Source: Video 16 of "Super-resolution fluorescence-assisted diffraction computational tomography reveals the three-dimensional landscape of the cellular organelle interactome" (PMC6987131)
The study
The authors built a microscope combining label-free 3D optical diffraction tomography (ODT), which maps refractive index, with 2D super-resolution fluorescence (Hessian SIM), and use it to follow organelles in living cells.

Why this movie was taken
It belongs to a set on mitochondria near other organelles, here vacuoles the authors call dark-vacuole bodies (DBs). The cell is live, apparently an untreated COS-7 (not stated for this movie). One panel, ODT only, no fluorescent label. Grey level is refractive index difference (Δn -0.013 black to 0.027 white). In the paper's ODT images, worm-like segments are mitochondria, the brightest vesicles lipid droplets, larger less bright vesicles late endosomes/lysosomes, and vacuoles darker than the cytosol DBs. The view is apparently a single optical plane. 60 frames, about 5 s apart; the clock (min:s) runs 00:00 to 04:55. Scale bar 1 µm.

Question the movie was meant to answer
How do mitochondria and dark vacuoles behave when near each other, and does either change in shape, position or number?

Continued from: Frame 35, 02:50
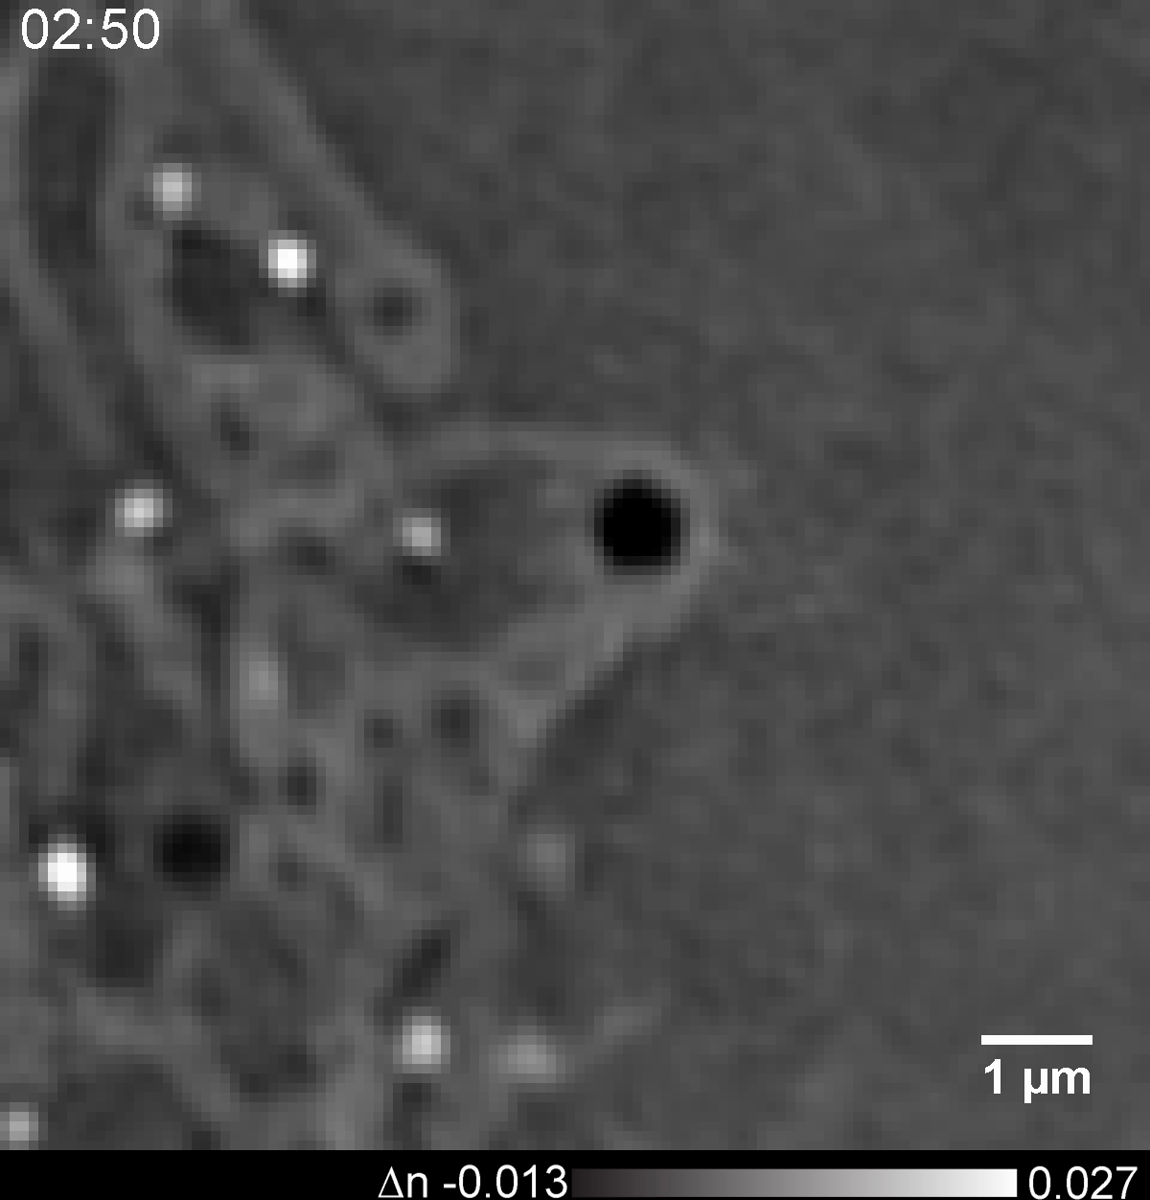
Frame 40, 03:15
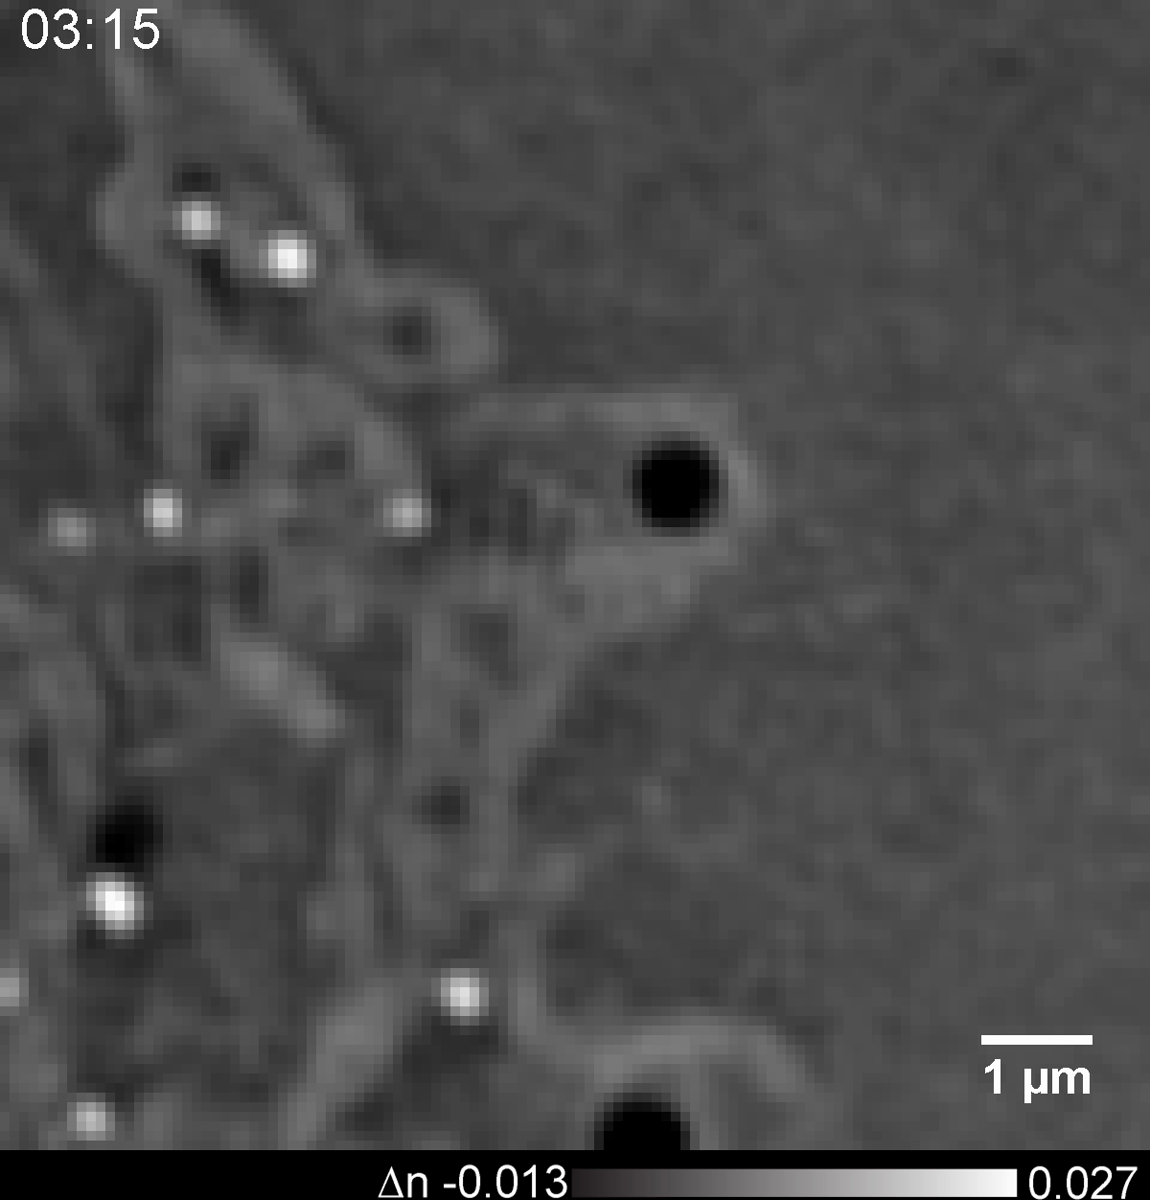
A second large vacuole enters beside the network and soon gains its own mitochondrial arch. A mitochondrial process is already reaching out there at 02:55, before the vacuole appears at the field edge by 03:00, so this visible vacuole probably did not push it out. By 03:15 the process curves over the vacuole, which is about 0.8 µm wide where it can be measured, so the pairing recurs, although contact is unproven.

The original vacuole advances in shrinking steps to 03:10, then shifts back slightly. It stays round but is now only about 0.72 µm wide, against 0.84 µm at the start; gradual loss of fluid, or a slow shift in depth, could explain this. Its mitochondrial tent, briefly spiked at 02:55–03:00, becomes a blunter loop with a little more space beyond the vacuole, suggesting tension eases or the loop tilts.

The deeper vacuole pales, then probably shuttles over 1 µm out and back by 03:10 before stopping beside a nearly stationary lipid droplet. The two upper droplets approach and part again, without fusing. The ringed mitochondrial end rounds up, still carrying its dark spot.

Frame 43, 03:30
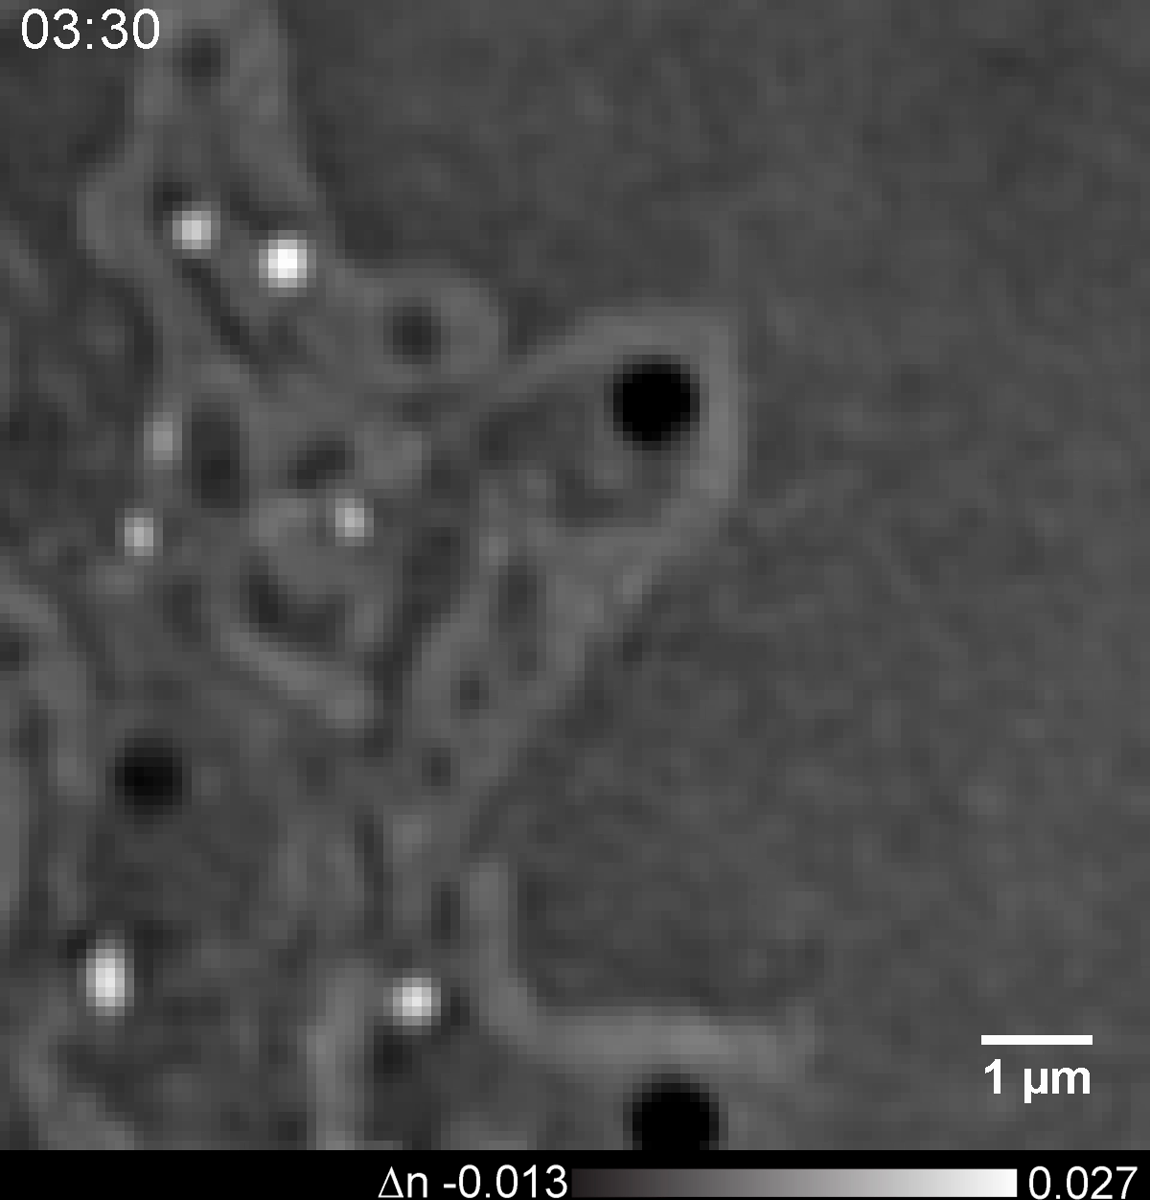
The large vacuole keeps moving inside its mitochondrial loop, now along the network's edge toward the ringed mitochondrion. It covers about 0.75 µm in three modest steps, round and unchanged in size. The mitochondrion reshapes with it: the upper limb is lifted by a similar amount and the lower limb lengthens and straightens, turning the blunt loop into a sharp corner. The slack I suspected at 03:15 is therefore brief, if real. Continued coupling fits, but pushing and a shared track remain indistinguishable.

The second vacuole comes fully into view by 03:25, yet its mitochondrial arch then flattens into a nearly straight rod while the vacuole stays close beneath. That arch was not a lasting wrap, so my 03:15 comparison was too strong.

The deeper vacuole and its neighbouring lipid droplet separate to nearly 2 µm, so their pairing was transient. Two other droplets merge into one bright spot at 03:25, then separate about 0.9 µm apart: overlap, not fusion.

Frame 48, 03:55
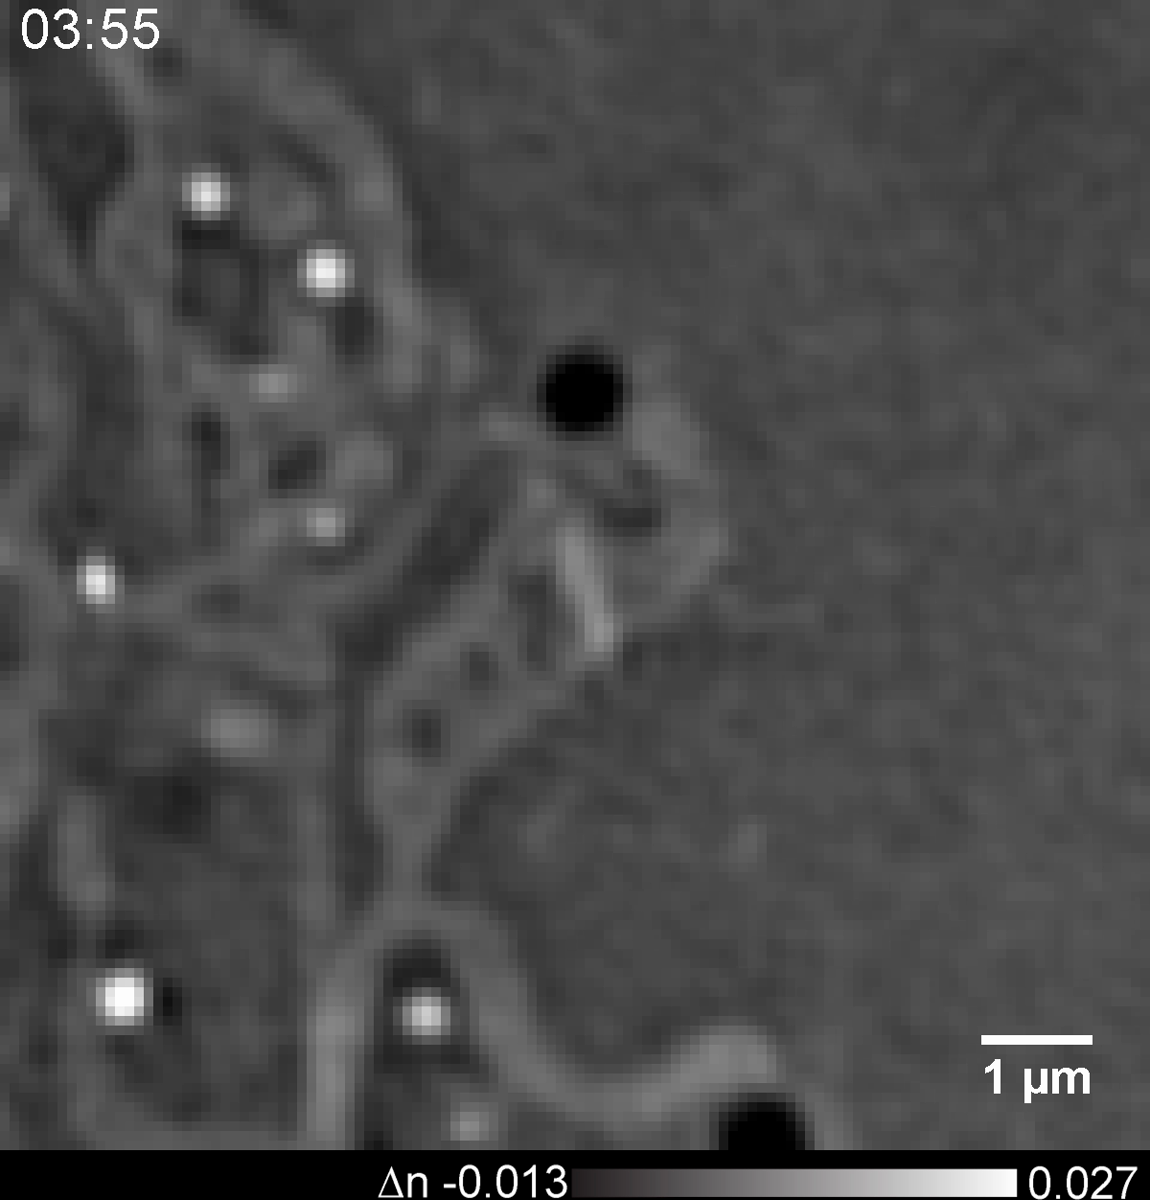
The large vacuole partly uncouples from its mitochondrial loop. It nudges outward against the corner until 03:45, then reverses and moves about 0.9 µm inward by 03:55, round and unchanged in size over this interval. This time the loop's outer bend stays almost in place instead of following, so any tether is weak or reversible and elastic recoil need not be immediate. The upper limb is interrupted beside the vacuole at 03:40, reappears, then is lost over it by 03:55, leaving the vacuole at the loop's open edge; tilt out of plane or division could explain this. At 03:55 a thin, straight rod about 1.4 µm long, denser than the other mitochondria, shows inside the loop; it may be a tubule seen edge-on or two overlapping ones.

The ringed mitochondrial end nearby draws back after 03:45 and loses its ring outline.

The second vacuole slides about 0.8 µm outward, mostly by 03:40, then stops. Its mitochondrion's tip stays raised over it while the middle sags into the vacated space, suggesting a flexible tubule shaped by its neighbour. That mitochondrion's other end forms a continuous arch with an adjacent strand by 03:55, through fusion or overlap. The deeper vacuole fades, probably leaving the plane.

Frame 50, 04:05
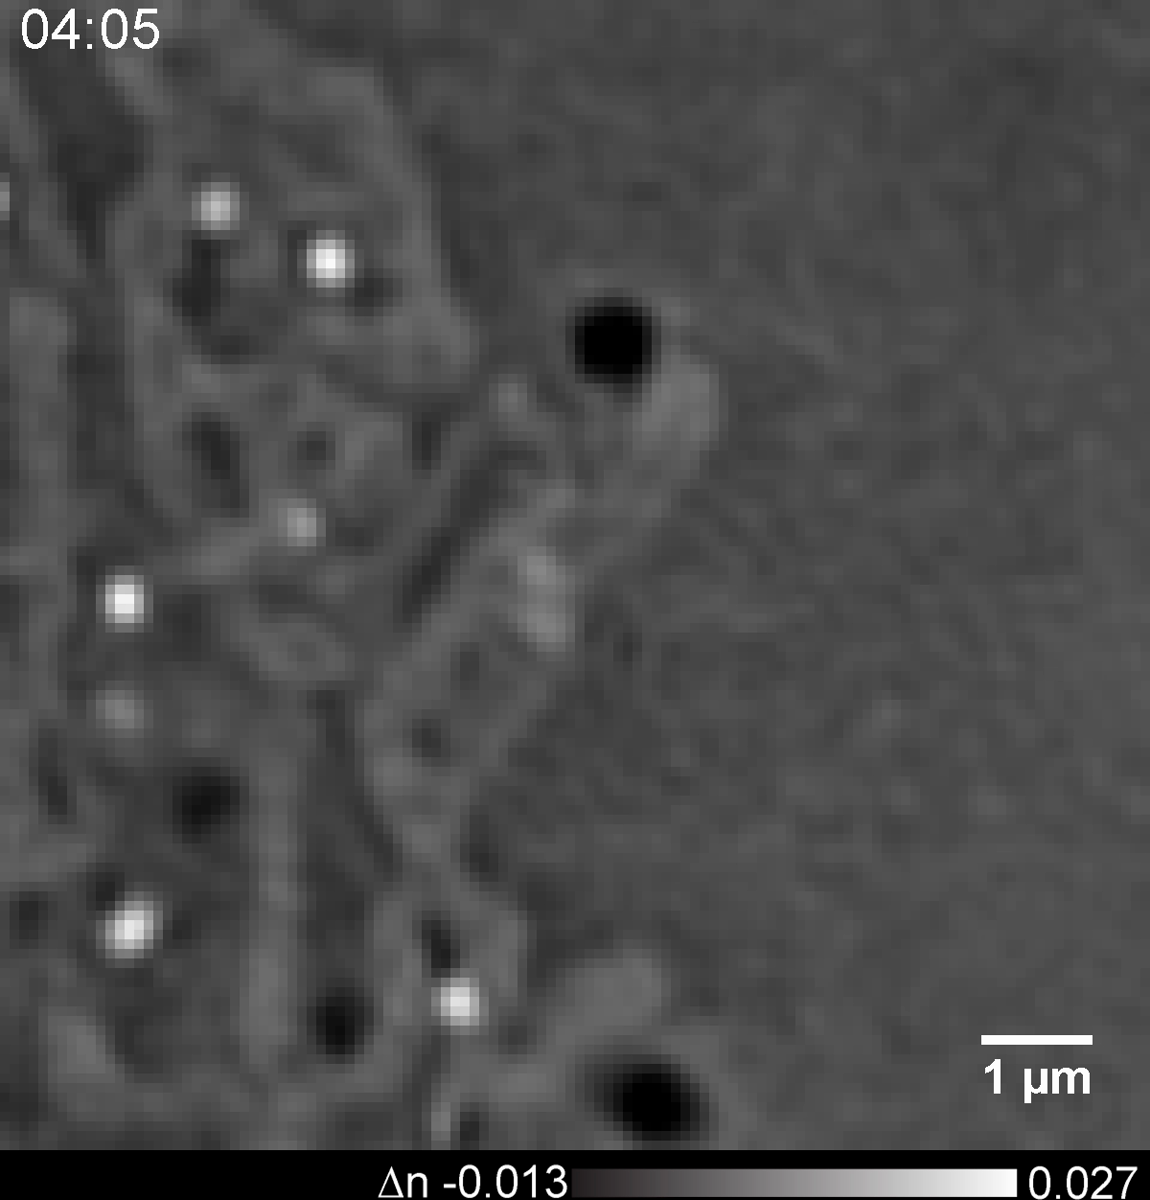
The large vacuole ends its inward move and turns outward, and its mitochondrial loop collapses into a club-shaped tubule pointing at it. The vacuole first moves about 0.3 µm away from the loop, along the network's edge, then about 0.45 µm outward, staying round and the same size. The loop still encloses a gap at 04:00; by 04:05 the gap has closed and the blunt mitochondrial end lies against the vacuole. Their association therefore outlasts the wrapping seen earlier, although a tilt of the loop could also close the gap. The dense rod inside the loop is still sharp at 04:00 and broken and fainter by 04:05, so it was short-lived in this plane.

The second vacuole runs about 1.3 µm inward by 04:00, probably motor-driven, then backs up about 0.4 µm. Its mitochondrion bends around its inner side at 04:00, then straightens into a short, blunt rod. The vacuole looks slightly oval by 04:05, stretched along its line of travel, so movement during acquisition is a likely cause. The mitochondrial continuity I noted at 03:55 is no longer clear, favouring overlap over fusion, though division or loss from the plane could separate them.

The deeper vacuole darkens again and another appears near the narrowing arch, probably both by entering focus rather than forming anew.

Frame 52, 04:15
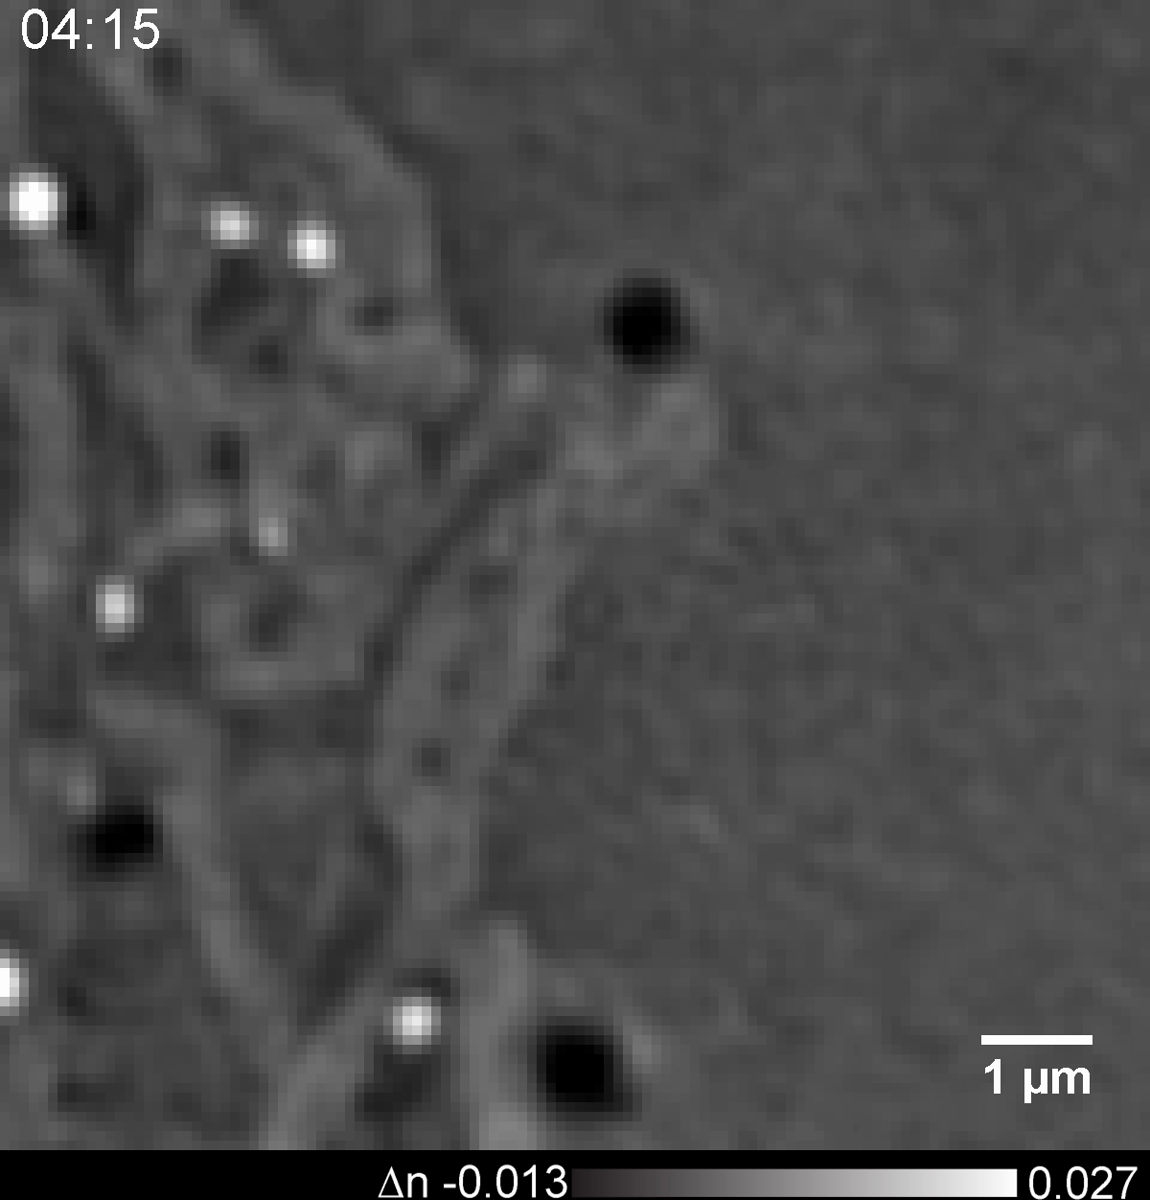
The large vacuole slips past the tip of its mitochondrion instead of carrying it along. It shifts about 0.1 µm, then moves about 0.4 µm outward by 04:15, while the mitochondrial end stays nearly in place and bends beneath it. It is still round; its edge softens and it looks slightly smaller at 04:15, which fast movement or a shift in depth could cause. A hook with a notch reappears at 04:10, so the filled club at 04:05 was a brief shape or tilt, not a lasting collapse. The two remain neighbours, but any link must slide or stretch.

The second vacuole runs about 0.65 µm outward, then about 1.4 µm back inward, at nearly 0.3 µm/s, which favours motor transport. The short mitochondrial rod does not follow the outward run; it withdraws or leaves the plane, and the vacuole ends beside another strand. It looks stretched again at 04:15, as much as at 04:05, so the oval shape goes with its fast runs and is more likely movement during acquisition than lasting deformation.

Deeper in, a long mitochondrion swings diagonally beside a dark, angular vacuole. This may be the earlier deep vacuole after an excursion of over 1 µm, or another entering focus.

